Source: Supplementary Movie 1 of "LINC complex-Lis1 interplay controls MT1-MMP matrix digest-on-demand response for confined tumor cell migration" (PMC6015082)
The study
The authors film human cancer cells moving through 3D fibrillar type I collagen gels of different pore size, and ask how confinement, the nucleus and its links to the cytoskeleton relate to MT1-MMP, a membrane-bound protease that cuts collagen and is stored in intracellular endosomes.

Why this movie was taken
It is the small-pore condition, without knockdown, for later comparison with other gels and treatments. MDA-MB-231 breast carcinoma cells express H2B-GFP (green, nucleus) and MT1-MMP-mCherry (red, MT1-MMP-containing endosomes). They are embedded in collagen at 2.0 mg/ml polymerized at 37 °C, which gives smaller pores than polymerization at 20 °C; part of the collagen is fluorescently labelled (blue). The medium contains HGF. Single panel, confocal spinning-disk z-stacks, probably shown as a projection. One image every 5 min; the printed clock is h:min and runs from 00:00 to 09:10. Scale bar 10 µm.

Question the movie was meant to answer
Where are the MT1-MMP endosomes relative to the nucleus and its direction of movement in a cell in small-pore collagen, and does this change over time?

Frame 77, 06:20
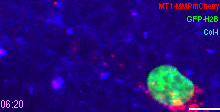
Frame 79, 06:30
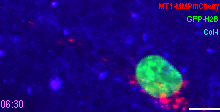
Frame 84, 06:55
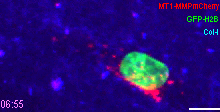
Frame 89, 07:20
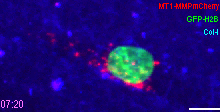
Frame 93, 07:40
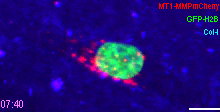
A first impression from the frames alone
Reversal order: a few MT1-MMP endosomes go first, then the nucleus, and the bulk reserve follows about an hour later. Seen: sparse puncta appear on the former rear side at 05:25-05:30 while the nucleus lingers at its farthest point. The nucleus then backs up, fastest at 06:25-06:30, with most of the reserve still at its trailing face. The reserve becomes predominantly frontal only by 07:15-07:40. Inference: the bulk perinuclear reserve does not set the direction. A small scouting pool, or the machinery that carries it, may mark the new front, and the main store re-polarises as a consequence. This separates two roles that the steady outward phase cannot separate.

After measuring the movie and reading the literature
Cell reverses before its main enzyme store does
In one cancer cell that turned back in a dense collagen gel, a few enzyme-carrying vesicles appeared on the future front side first, the nucleus then retreated, and the main vesicle store came round about 1.5 hours after that retreat began; other cells in the same paper do not all follow this order.

The tests this claim needs most cannot be run here: there is no second unperturbed reversal, no label for protrusion, microtubules or centrosome, and no manipulation. What follows is the order of events in one cell, and cause is untested.

MDA-MB-231 cells in dense collagen usually keep their MT1-MMP endosomes ahead of the nucleus. The cell in Movie 1 does so for about five hours, then turns back. The nucleus slowed from about 04:30, was farthest out at 05:20, had clearly retreated by 05:45 and made its fastest step at 06:15-06:30. Puncta on the former rear side rose for good from 05:15-05:20, from none to 2.5, 3.3 and then 6.7 per frame in successive periods. The bulk stayed behind: 13% of the signal was on the new-front side at 06:30, 35% at 07:10, and its centroid crossed at 07:15. The lag is about two hours from the turning point, 90 min from clear retreat, and an hour only from the fast step. The field edge clipped the reserve from about 04:20 to 06:30, but the crossing happened in view.

Several measurements speak against a scouting pool. Stray puncta occurred at 02:25-02:40 without reversal. The nucleus slowed before the sustained rise. Puncta may only make visible a tail that had become a protrusion.

Across the paper's movies, nucleus-before-bulk is clear in two of five reversals. A DN-KASH cell (Movie 5) repeats it, with crossing about 20 frames after the fast move, though its new-front share had already risen to 0.29 earlier, perhaps from neighbouring cells. A GFP-LMNA cell in large pores (Movie 3) goes against it in both reversals: the reserve crosses around the turning point and, the second time, leads the fast return. A Lis1-depleted cell (Movie 6) reverses with its reserve already split and later mostly behind, which is not a repeat.

The paper does not report the order. Fig. 2a ends at 03:45, before the turn, and the rose plots pool all time points. Fig. 2g marks a turn without timing.

The likeliest explanation is ordinary repolarisation, with organelles grouped at the centrosome coming round last. The nearest paper opened already cites the principle that the centrosome follows a new pseudopod rather than setting direction (PMC9179490). What remains new is the timing of these endosomes in one cell: most of the visible reserve was still behind the nucleus when it began to return. That is a modest case of a known kind.

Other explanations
1. Scouting endosomes mark or cause the new front: about 10%. For: sustained puncta precede measurable retreat by 20-30 min in 1 of 1 timed reversal; puncta seen ahead of the fast return in Movie 3, frames 60-64. Against: stray puncta without reversal at 02:25-02:40; the nucleus had already slowed; in Movie 5 puncta beyond the upper pole are clear only from about frame 64, after the fast move began (by eye).
2. Bulk already crossed out of focus or out of field: about 10%. For: clipping until about 06:30; a reviewer said an earlier Movie 1 projection did not span the cell. Against: from 06:40, fully in field, most signal is at the trailing face and shifts round during the next hour; the authors said they then supplied the whole stack. No z-data here to settle it.
3. Passive displacement: nucleus and reserve dragged back together, the reserve trailing: about 10%. For: collagen landmarks shift in the return direction around 06:00-06:40 (noisy). Against: the reserve later overtakes the nucleus.
4. Detection or brightness artefact: about 5%. Against: the same detector reads zero at frames 41-50 apart from one far spot, and puncta are visible by eye.

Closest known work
PMC9179490 (opened, passages), nearest: centrosome positioning in migrating Dictyostelium. Its discussion cites an earlier study in which the centrosome reorients about 12 s after a new pseudopod and so does not determine direction. Same: new front first, centrosomal organisation follows. Differs: amoeboid cells, seconds, no protease endosomes, no reversal in collagen.
PMC6015082 (source, opened): same movie; stores centrosome-centred ahead of the nucleus; reversal not timed.
PMC5898915 (abstract only): endothelial cells without centrosomes still polarise and move.
PMC8595366 (abstract only): multi-step repolarisation of neutrophil-like cells in channels.
PMC9355896 (abstract only): KIF3A/KIF13A carry MT1-MMP vesicles along microtubules.
Left as new: only the timing of MT1-MMP endosomes against the nucleus during one reversal in dense collagen. No paper timing this was found; eight searches of titles and abstracts, so weak evidence of absence.

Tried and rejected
- Rear puncta absent before 05:15: rejected.
- Clipping creates the lag: rejected.
- Universal order: rejected by Movie 3. First reversal: new-front share 0.62-0.75 at frames 16-17, at the turning point, then 0.34-0.61 until frame 28. Second: old-front share 0.24 at frame 64 and 0.00 at frame 70, before the fast return (y 45 to 110, frames 70-73) but after slow drift from y 20. Text, scale bar and top edge clip parts of both.
- Movie 6 as a repeat: withdrawn. Signal was already split about half and half (0.45-0.59 above the nucleus, frames 25-61) before the return, and afterwards 0.55-0.86 lay behind.
- Collagen displacement as a time stamp: too noisy.
- Direction of single puncta: not attempted, 5-min sampling too coarse.
- Movies 2 and 4: contact sheets only, no clean reversal seen.

